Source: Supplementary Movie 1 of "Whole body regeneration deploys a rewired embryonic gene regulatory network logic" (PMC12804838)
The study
The authors compare embryonic development with whole-body regeneration in the sea anemone Nematostella vectensis, using gene expression time series and drugs that block apoptosis, MEK/ERK signalling or canonical Wnt (cWnt) signalling.

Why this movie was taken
To follow cWnt signalling, the authors made a CRISPR/Cas9 knock-in line, Nvβ-catenin::mCherry, in which the red fluorescent protein mCherry is fused in frame to the C-terminal end of the endogenous β-catenin. Positive F1 animals were outcrossed and early cleavage stages of their offspring were examined to check the line. One embryo is filmed, with no drug treatment mentioned, in a single panel shown in greyscale. Brightness is taken to be the mCherry signal, reporting where the β-catenin fusion protein is; its location in the cell is used as a read-out of the pathway. The timelapse covers 0-8 h post fertilization in 234 frames. The frame interval, microscope, temperature during filming and scale are not given, and the first and last frames carry no clock or scale bar.

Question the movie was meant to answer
Where in the embryo and within its cells is tagged β-catenin found during early development, and does this change over time?

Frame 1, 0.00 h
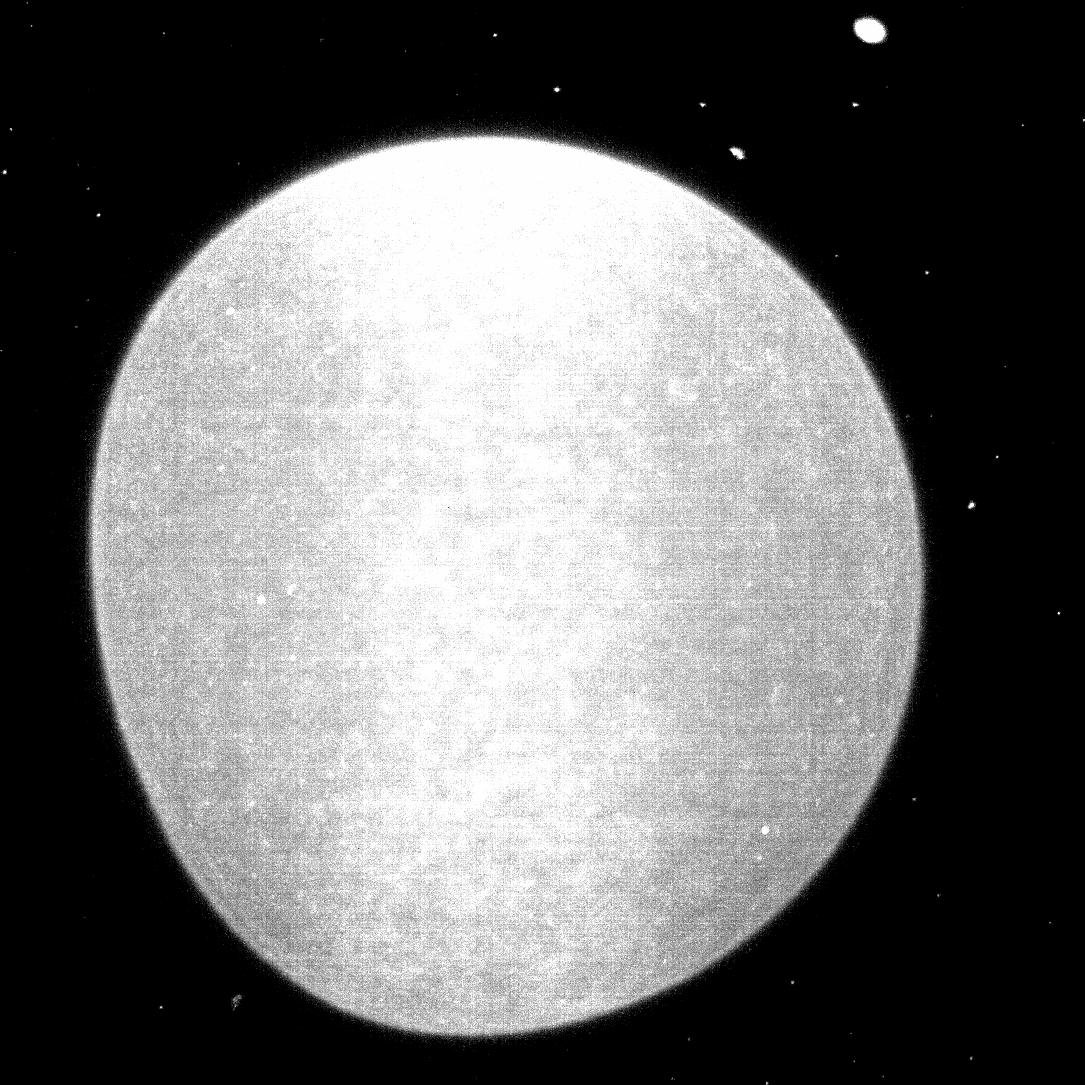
The system is a *Nematostella* embryo, at this point one large yolky cell. β-catenin has two jobs here: it links cadherins to actin at cell contacts, and it carries the cWnt signal. Without that signal, a destruction complex containing Axin, APC and GSK3β marks free β-catenin for degradation; when the complex is inhibited, β-catenin accumulates, enters nuclei and works with TCF to control genes. Where it does so in *Nematostella* has been disputed. Injected β-catenin fusions were reported in nuclei of the animal, future oral half (PMC3035026), whereas a tag on the endogenous protein marked nuclei over about two thirds of the cleaving embryo, on the vegetal, future aboral side (PMC11903683). Because mCherry is also fused to the endogenous protein here, the movie can test when nuclei load it, in which cells, and whether it also marks new cell junctions.

The embryo is still undivided: its outline is smooth and rounded, with no furrow or internal boundary, and neither a nucleus nor an enriched cortex stands out. Signal fills the cytoplasm, stronger at one edge and through the middle. That edge could be the animal pole, but much of the signal is saturated, so the gradient cannot be trusted as a protein gradient. Any fusion protein this early is probably maternally supplied, as the early nuclear pool was in that endogenous-tag study, and yolk autofluorescence may contribute. Localized cWnt activity is therefore not yet demonstrated.

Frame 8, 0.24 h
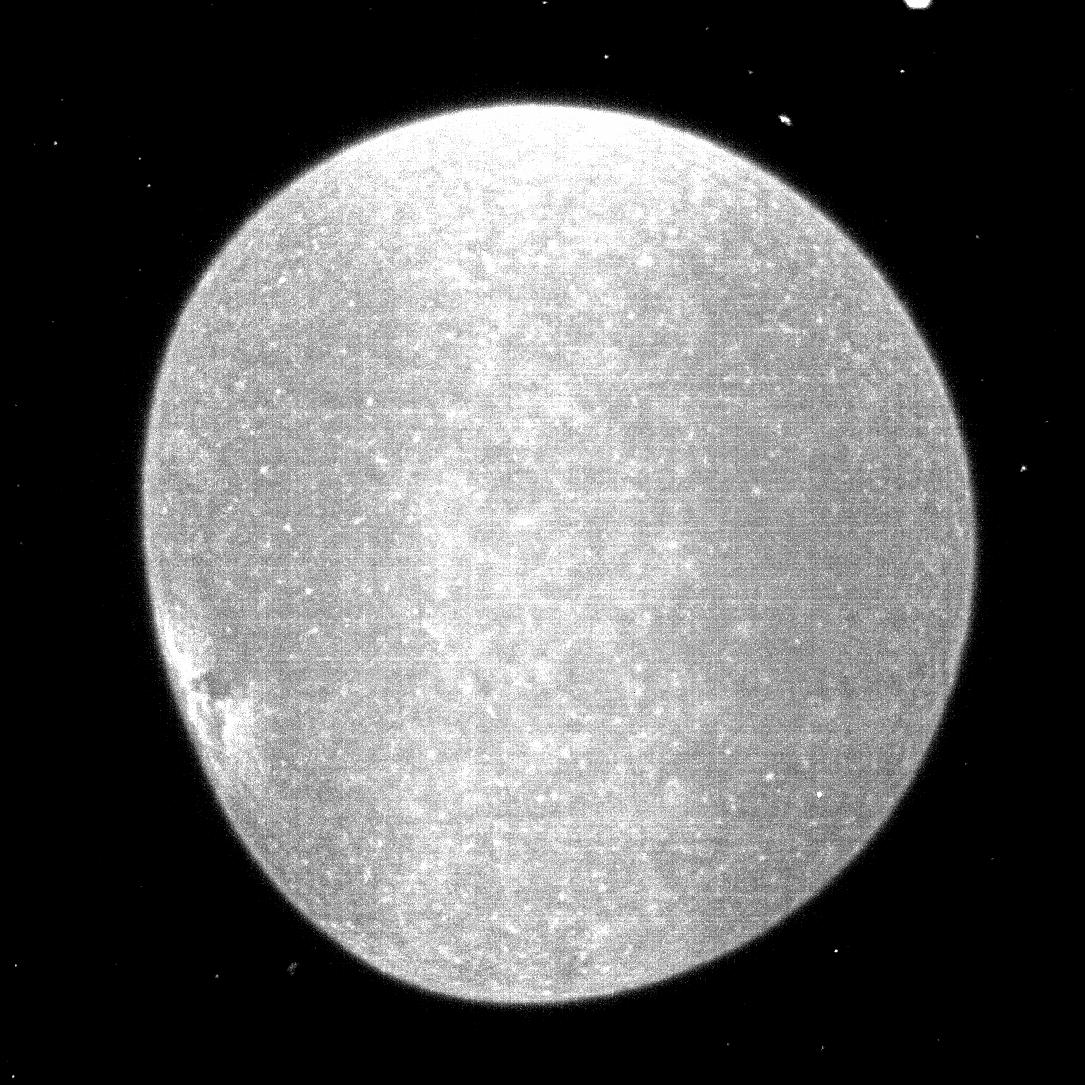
The embryo has probably begun its first cleavage. Around 0.14-0.17 h, one flank develops a streaky bright patch at its edge, and by 0.24 h this has become two bright zones flanking a small dark cleft, while the rest of the outline stays smooth. In cnidarian eggs the furrow typically cuts in from the animal side, where the nucleus lies, as an actomyosin band draws the cortex inward and gathers membrane into folds. The patch could therefore be tagged β-catenin concentrated at the furrow, or simply folded cortex. A local surface contraction without division is not excluded. If this is the furrow, the animal pole probably lies here, so the bright edge suggested earlier is a poor candidate.

Puncta also become distinct across the embryo, perhaps vesicles or yolk granules, but falling saturation would unmask them. The overall dimming may be bleaching and does not show β-catenin degradation. No nuclear signal is visible, so cWnt activation remains undemonstrated.

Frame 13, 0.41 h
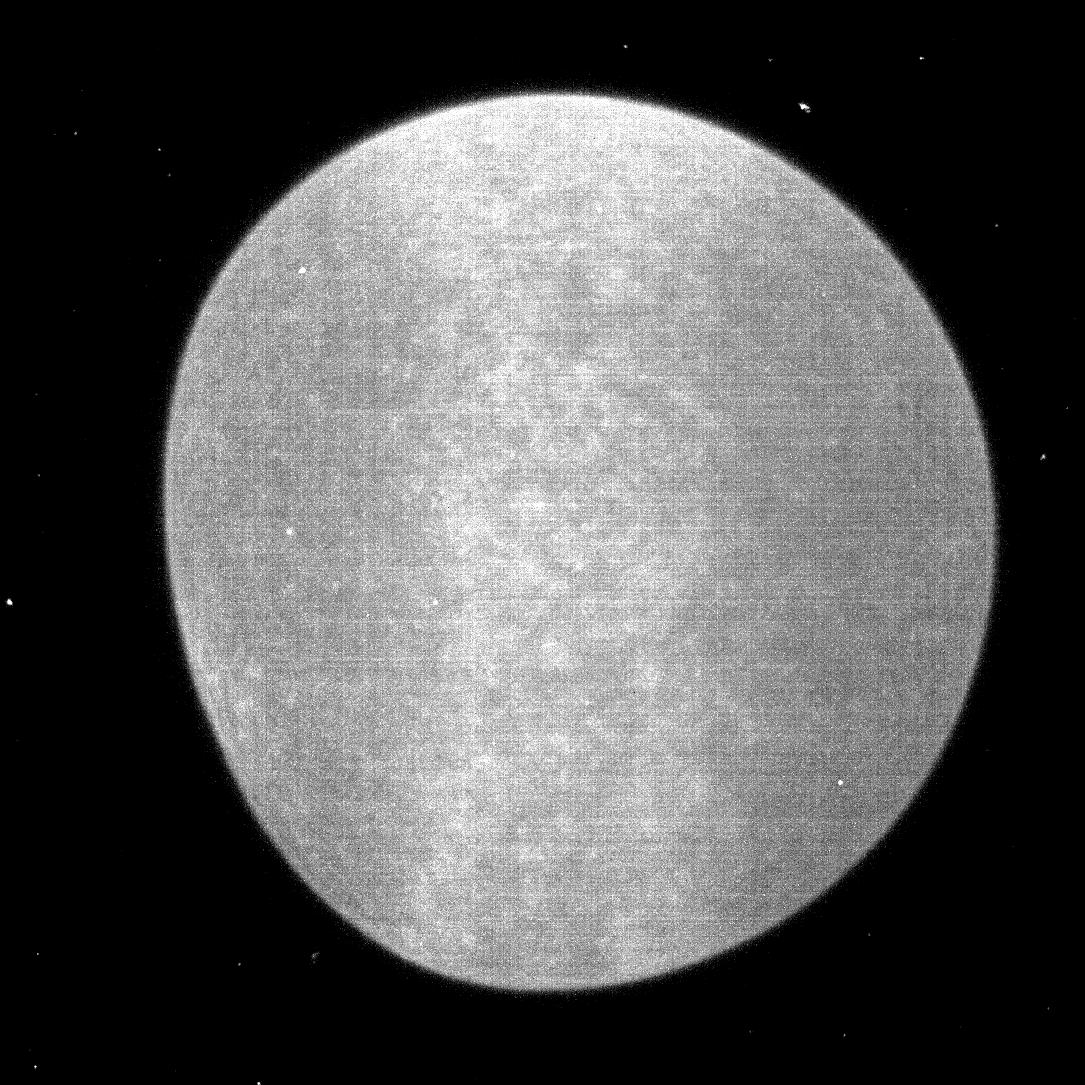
The embryo is still a single cell, because the suspected furrow did not go forward. Instead of cutting deeper, the small dark cleft closes up without moving along the flank and its bright margins fade steadily, leaving a faint streak by 0.41 h, with no boundary crossing the cytoplasm. It may be an abortive furrow: some cnidarian embryos divide nuclei before the cytoplasm is successfully partitioned, so a contractile band could form, pull the cortex in and relax. A cortical fold unrelated to division, perhaps linked to fertilization or to the pronucleus, remains possible. Cleavage in *Nematostella* usually begins roughly two hours after fertilization (PMC3680055), so a furrow this early would require the movie's clock to start later than fertilization. As an animal-pole landmark the site is still only a guess.

Most puncta also disappear across the embryo, most abruptly between 0.31 and 0.34 h, when they roughly halve. Such a joint loss suggests the focal plane left the cortex, which could also hide part of the dimple; dispersal of cortical vesicles is possible. The remaining signal is diffuse and cytoplasmic, with no resolvable nucleus, so there is still no evidence of β-catenin entering nuclei or of regional cWnt activity.

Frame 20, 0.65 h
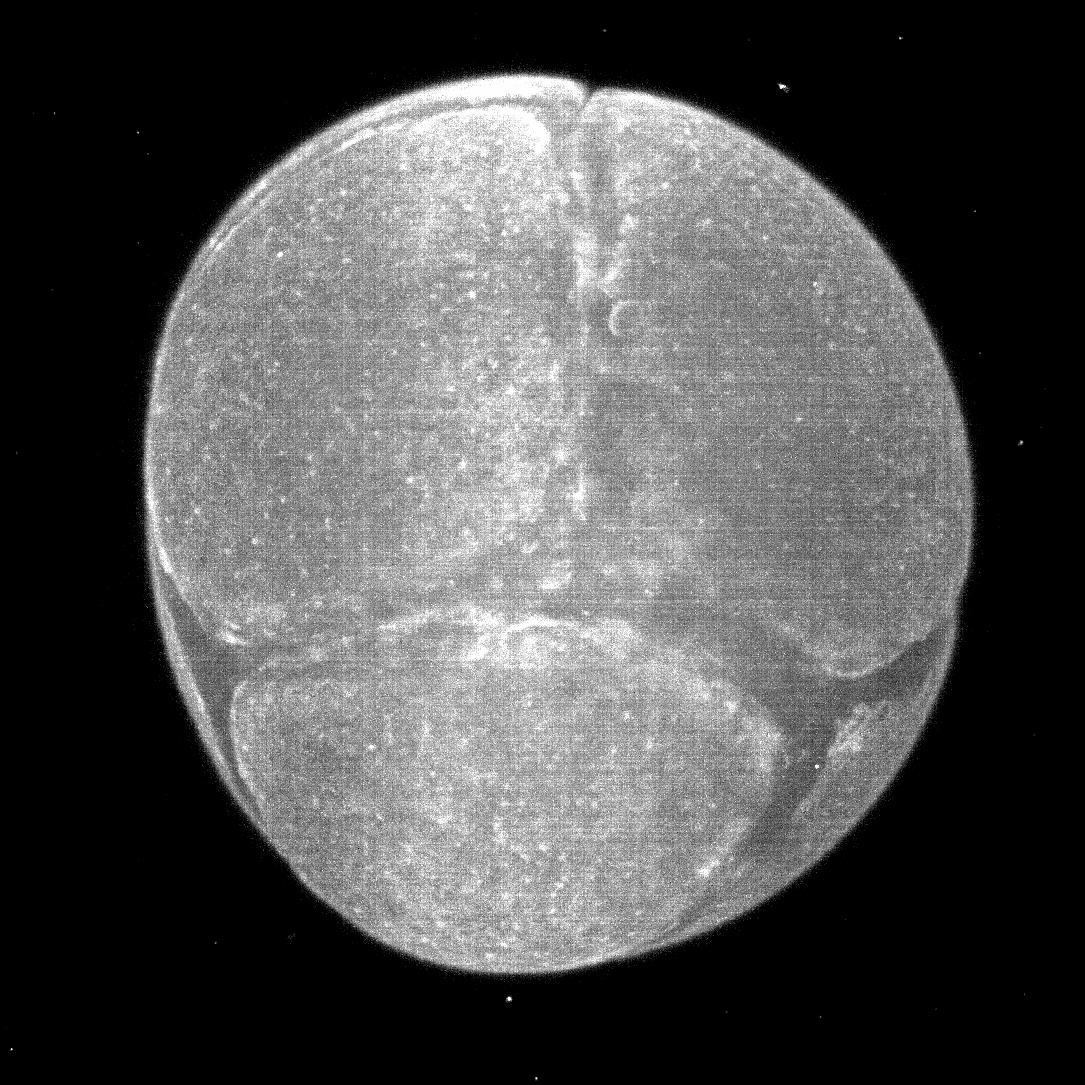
The embryo now cleaves, and several cells form almost together instead of by a clean two-cell step. Furrows start at separate flanks by 0.55-0.58 h, one of the first at the very stretch of cortex where the dimple had formed and relaxed. Another notches the opposite margin by 0.62 h, and by 0.65 h they meet in a T, separating three large blastomeres and part of a probable fourth. A furrow reopening at the same place strongly suggests that the dimple was an abortive first furrow, with the nuclei dividing and the shared cytoplasm being partitioned only now, all at once; the nuclei themselves cannot be seen. Cleavage this soon also suggests that the movie's clock does not start at fertilization.

Puncta return as furrowing begins, as they accompanied the dimple, hinting at a cell-cycle-linked cortical change, though refocusing could contribute. Ragged bright patches line parts of the new boundaries. They may be β-catenin recruited to nascent cadherin contacts, but folded membrane would look similar. No nucleus stands out, so cWnt activation remains undemonstrated.

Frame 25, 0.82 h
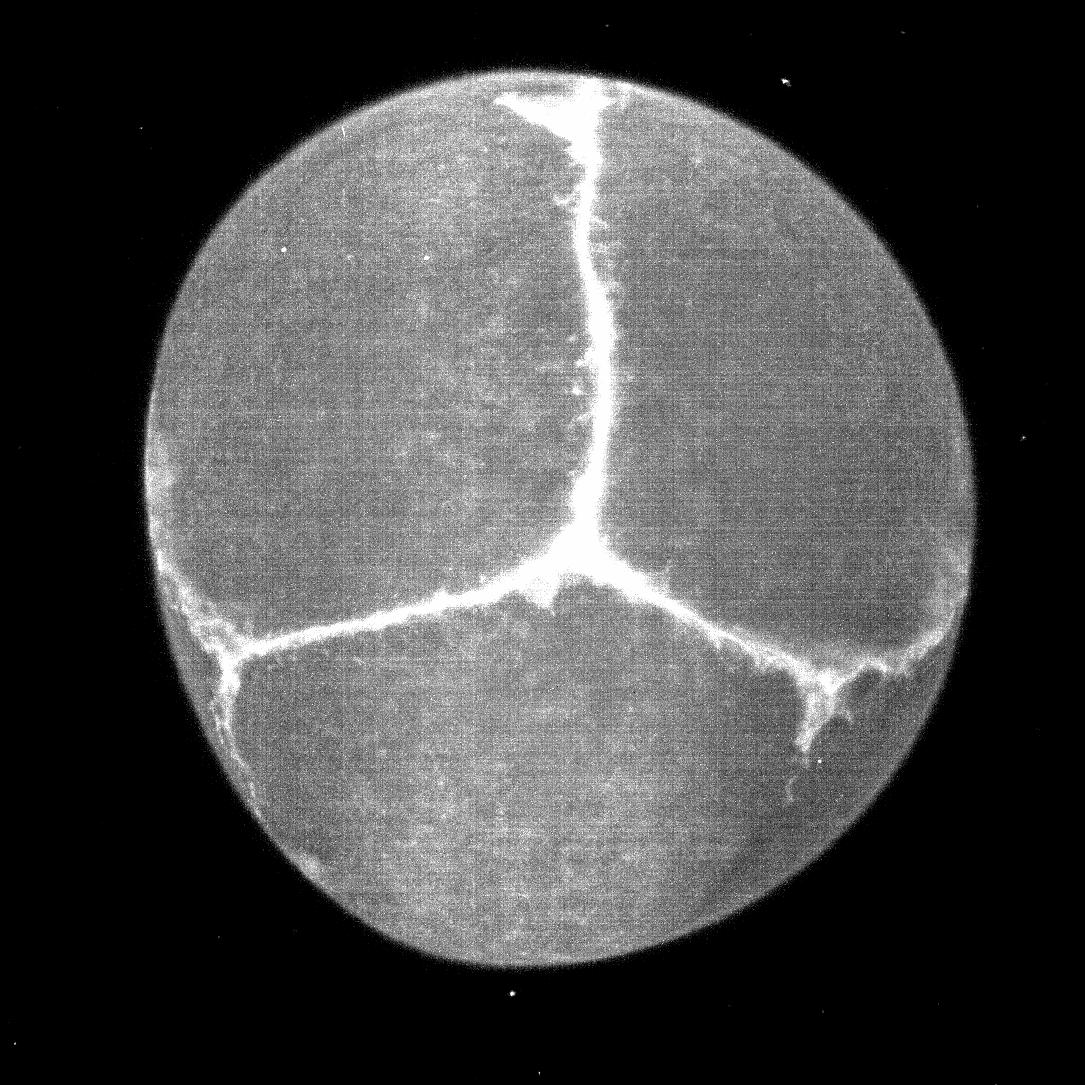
The blastomeres now press together and load β-catenin onto their shared contacts. The clefts close first, by about 0.72 h, as rounded cells flatten against each other and the T-shaped meeting point becomes a Y. Only then does the junctional signal rise, abruptly between 0.76 and 0.79 h, saturating by 0.82 h while outer surfaces stay dim. This favours recruitment to cadherin complexes over the folded membrane I considered earlier, although membranes turning edge-on would add brightness. A rise within minutes suggests relocation of existing protein, as new mCherry would need time to mature.

Fine spikes project from the contacts, possibly actin-rich protrusions or membrane folds that help the cells adhere. Puncta vanish again after furrowing, as they did after the dimple closed; with contacts still sharp, this strengthens a cell-cycle-linked cortical change, though a deeper focal plane remains possible.

No nucleus stands out: β-catenin's adhesive role is visible, its cWnt role is not.

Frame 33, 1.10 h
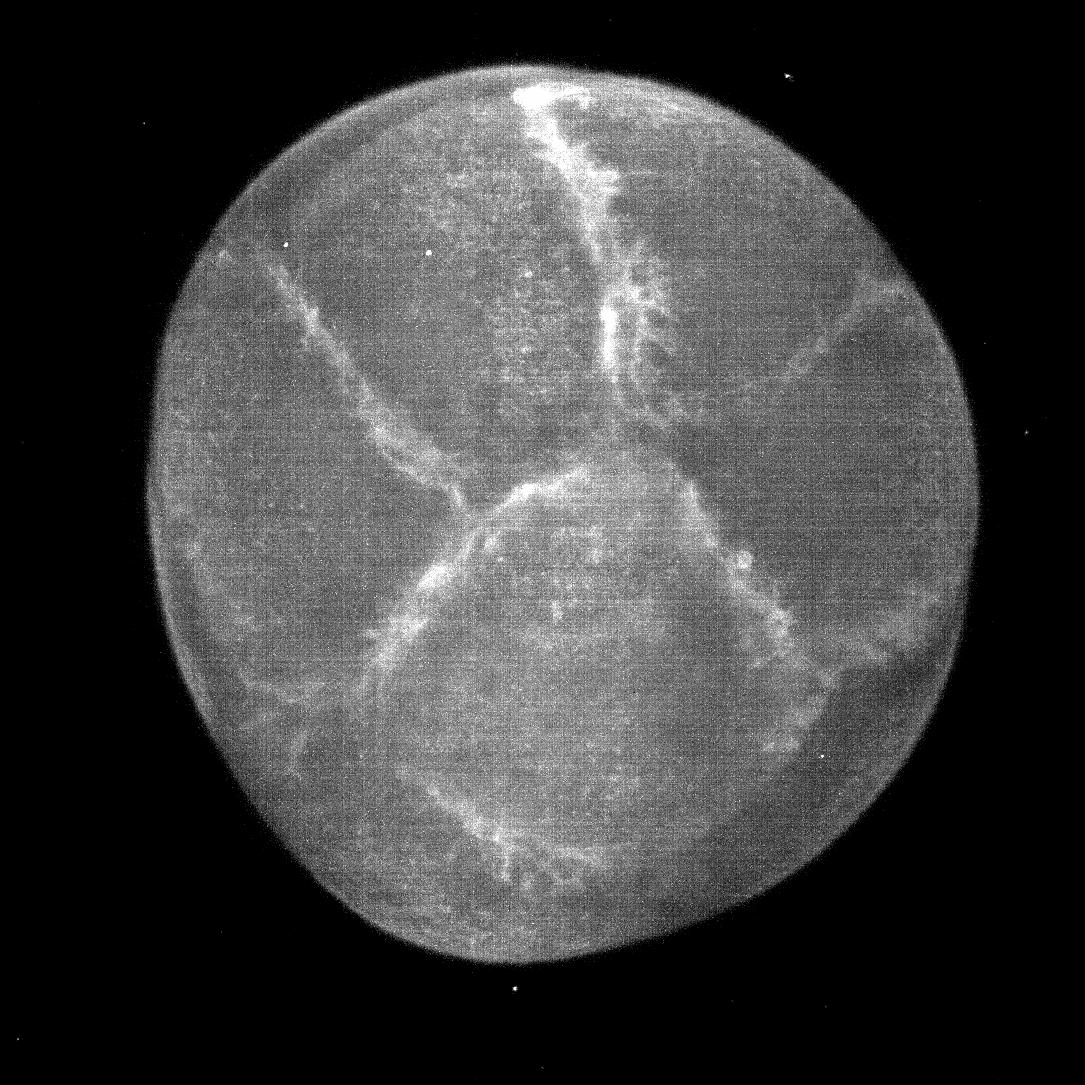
The blastomeres have divided again, and they loosened their junctions first. From 0.86 h, β-catenin thins along the old contacts, soonest away from the central meeting point, before any new furrow shows. Earlier work on *Nematostella* embryos describes contacts weakening with each mitosis and re-forming afterwards, which fits, although membranes tilting out of focus would also thin the signal.

Cortical patches then spread over the embryo at 0.96 h, and by 1.00 h bright clumps line new boundaries. These cut each of the three large cells, and by 1.10 h the clumps have given way to fainter, fringed contacts. The clumps are probably furrowing cortex or folded membrane, perhaps with some junctional β-catenin.

The dimple, the first cleavage and this one began about 0.4 h apart, each with a cortical change. That regularity supports a cell-cycle clock, and the dimple as an abortive furrow. No nucleus stands out, so cWnt activation remains undemonstrated.

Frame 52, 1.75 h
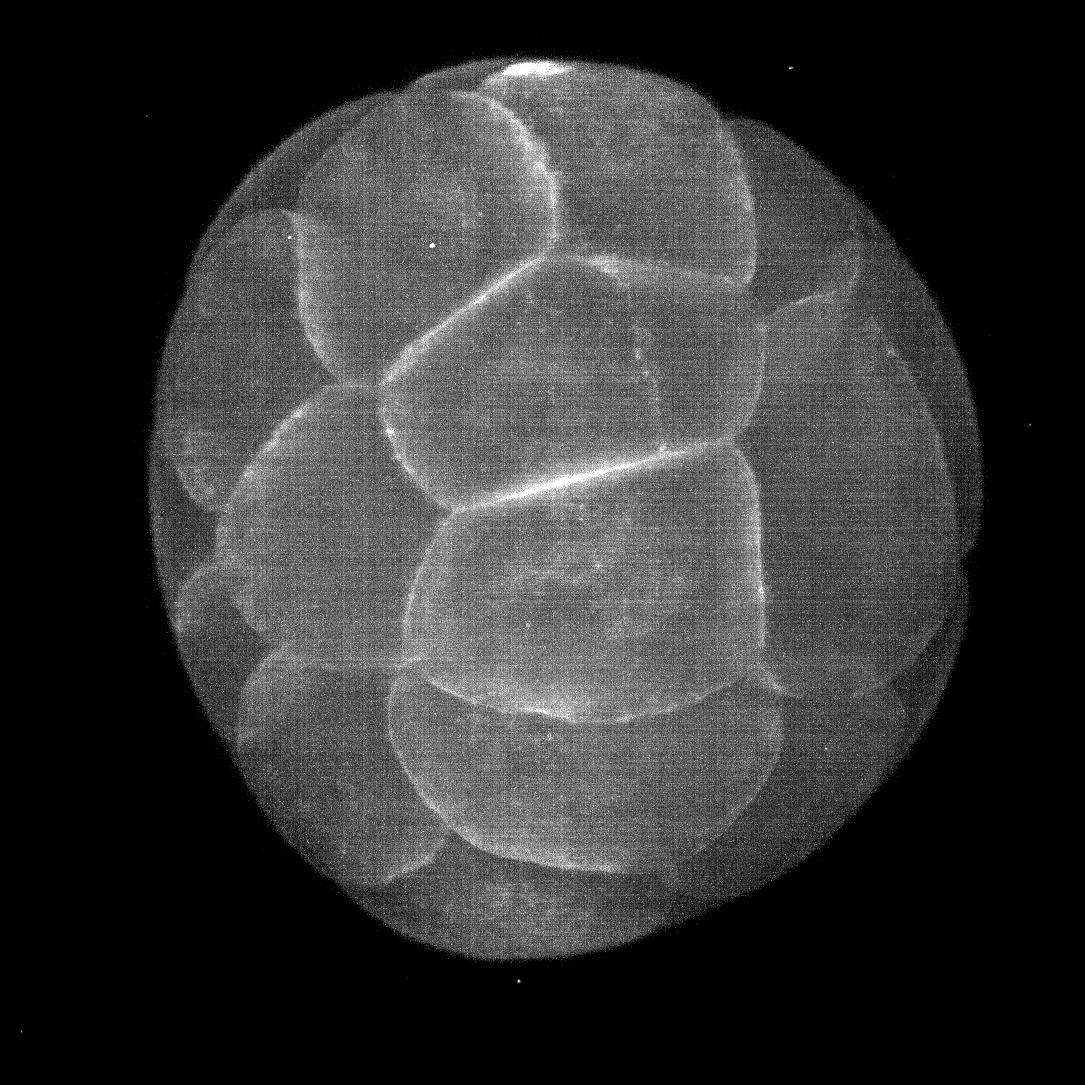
The blastomeres complete another round of contact building, rounding, division and rebuilding. From 1.10 to 1.31 h the fringed contacts tighten into straight lines and load β-catenin, most strongly between the cells that met at the first three-way junction, repeating the post-cleavage recruitment seen earlier. At 1.34-1.41 h the cells bulge outward and scallop the embryo's outline while some contacts turn ragged, which the earlier cleavages did not show. By 1.44 h new boundaries cut across several blastomeres and the contacts are dimmer, about 0.4 h after the last cleavage, strengthening the cell-cycle clock.

The cells then press back together into a smooth outline, with contacts still ragged until 1.65 h. By 1.75 h the fringes have vanished and the cells bulge out again, about 0.4 h after the first bulging. Since that first episode came just before furrowing, both are probably mitotic rounding driven by rising cortical tension.

The old contact crossing the central cells instead fades to a beaded line, and the outline of the pair bulges as if it were one cell. It may be losing adhesion complexes, tilting away from view, or breaking down so the two cells rejoin; this interval cannot yet distinguish these.

Faint central clouds in some cells may be perinuclear or spindle-associated material, but no nucleus is clearly enriched, so cWnt activation remains undemonstrated.

